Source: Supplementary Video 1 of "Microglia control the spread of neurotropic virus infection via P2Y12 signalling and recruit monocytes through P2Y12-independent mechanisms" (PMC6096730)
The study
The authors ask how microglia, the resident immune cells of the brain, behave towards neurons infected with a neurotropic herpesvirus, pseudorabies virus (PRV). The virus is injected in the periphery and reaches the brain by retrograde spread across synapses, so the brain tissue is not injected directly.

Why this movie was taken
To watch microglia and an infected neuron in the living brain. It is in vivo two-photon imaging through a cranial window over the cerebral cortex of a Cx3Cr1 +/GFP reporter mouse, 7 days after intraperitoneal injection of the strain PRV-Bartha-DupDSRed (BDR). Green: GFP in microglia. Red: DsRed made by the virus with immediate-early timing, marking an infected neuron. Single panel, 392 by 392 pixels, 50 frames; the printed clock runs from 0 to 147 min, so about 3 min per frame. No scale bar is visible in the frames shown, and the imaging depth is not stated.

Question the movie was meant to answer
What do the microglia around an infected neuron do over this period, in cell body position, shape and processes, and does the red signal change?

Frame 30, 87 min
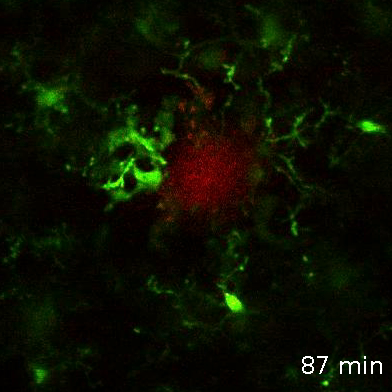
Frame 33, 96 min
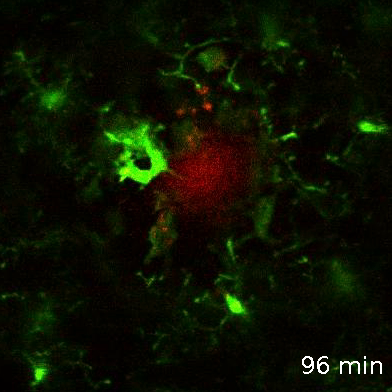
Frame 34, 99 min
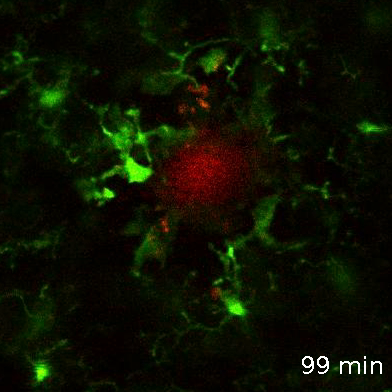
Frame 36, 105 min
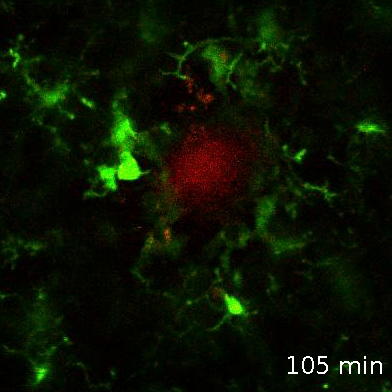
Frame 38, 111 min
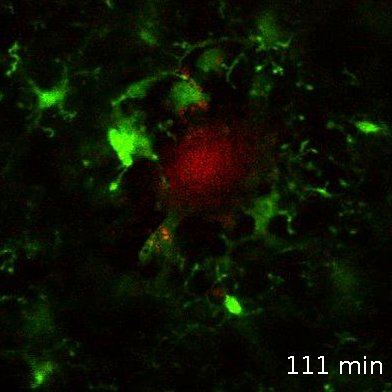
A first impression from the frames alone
A branched far-side microglia may convert to a sheet-like amoeboid cell in about 10 to 20 min. From 48 to 84 min a large arbor converges on a hazy GFP body at the neuron's margin. Trunk and body are lost at 87 to 96 min, leaving scattered process pieces, and a smooth, unbranched GFP cell is present on the lower far side by 96 to 99 min and grows in area by 108 to 117 min. If these are one cell, the movie holds a candidate transformation in place from ramified to amoeboid, which would answer whether the crowding cells are resident microglia. The link between the two is inference; nobody can follow the body continuously here.

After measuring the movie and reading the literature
Branched cell and smooth cell briefly coexist
Beside one virus-infected neuron, a branched microglia fades from view while a smooth sheet-like shape brightens about 11 micrometres away, but the two are visible together with a dark gap between them, so this movie does not show one cell turning into the other.

The question is whether a branched microglia beside the infected neuron turns into a smooth, sheet-like cell in 10 to 20 min. The test that would decide it, following both structures through depth, cannot be run on this single-panel movie. There is one candidate pair beside one neuron, and it was followed continuously in 0 of 1 cases.

The parts exist. A large arbor meets a hazy GFP body at the neuron's edge from about 48 min; its trunk is lost between 84 and 87 min, and a smooth form is strong by 99 min. The dates need correction: the body dims from 72 min and the smooth form is clear at 90 min.

The link does not hold up. From 87 to 93 min both are seen at once, about 11 um apart with a dark gap, more clearly than in 97 to 100% of shifted control positions. The body fades in place, moving about half a micrometre through 96 min, and a branch node of the arbor persists to 108 min. Some measurements are weaker or go the other way. By 105 min the two-hump pattern is gone, and haze at the sheet's site before 87 min is not decisive. The sheet joins the lower soma better than the arbor body in frames 31 to 37, but by little at first and not in frames 28, 30 and 38.

Focus alone does not explain it. Early sharp cells vanish without moving and others appear, so the section changes over the movie. Yet two nearby somata stay sharp through 75 to 96 min and the far field is steady while the near field changes. I infer slow drift plus real local rearrangement; the cause is untested, and so is the identity of the sheet.

The source paper prints these frames in Fig. 2c, with arrowheads at the arbor base and later at sheets, and reports recruitment only. Fig. 2d-e do not cover the event. Supplementary Fig. 7 shows P2Y12 on a GFP cell around a DsRed neuron, but that cell keeps its processes. The authors took 12-plane stacks every 3 min, which could trace the cell.

Rapid change from branched to amoeboid is already known: zebrafish microglia engulfing an ablated neuron round up within minutes. A genuine conversion here would be a new case of that. I give it about 10%. Whether the crowding cells are resident microglia stays open in this movie.

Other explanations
1. True conversion of the arbor cell into the sheet (about 12%, including a connection outside the section). For: timing, closeness (about 11 um), near-field change while far field and anchors are stable, body path as good as the lower-soma path in some frames. Against: overlap, gap, stationary body, persisting branch node. Needs volumetric tracking; not runnable.
2. Focus alone (about 10%, a subset of the preferred reading). For: somata enter and leave the section; red blob narrows (FWHM y 68 to 43 px) and moves about 30 px while tracked anchors move about 14 px or less. Against: anchors sharp in frames 26-33 and no far-field jump.
3. Sheet is part of the lower soma's cell (about 30%, a subset). For: checks. Against: small, inconsistent margin; touching cells look the same.
4. Sheet is an incoming leukocyte (about 8%). The paper finds CD45-high round or elongated leukocytes, mostly Iba1-negative and all P2Y12-negative. Against, from other tissue: Supplementary Fig. 7 shows P2Y12 on a Cx3cr1-GFP cell around a DsRed neuron, but that cell still has processes and is not this sheet. No marker in the movie.

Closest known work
Nearest opened: PMC4553390 (passages), zebrafish spinal cord: branched microglia become a small round amoeboid body within minutes while engulfing a laser-ablated neuron, on average 27 min to engulfment. Same kind of change and time scale, followed in single cells; differs in species, laser injury and round shape. Nothing demonstrated here is left as new; only the unproven possibility of the same change in mouse cortex near an infected neuron.
PMC6096730 (source, passages opened): same movie; recruitment, no tracked conversion.
PMC11208608 (passages opened): mouse slices, process retraction, sphericity peaking at 1-2 h after slicing.
PMC7250868 (abstract only): CX3CR1-GFP spinal cord slices, phagocytic cups at axotomised motoneurons.
PMC7982483 (abstract only): imaging surgery may change microglial state.

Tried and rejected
Field-wide focus jump at 84-87 min: rejected as sole cause. Body sliding along the margin into the sheet: not seen through frame 33. Template match of early haze to later sheet: not specific, not used. Haze brightness against near-field positions: 88th percentile, not decisive. Path connection to the lower soma: favours it in frames 31-37 but not in every frame, so not used as proof. Anchor tracking in a check used wrong positions; redone in checks. Other movies viewed: infected co-culture, uninfected co-culture, 3D rendering; none tests an in vivo arbor.

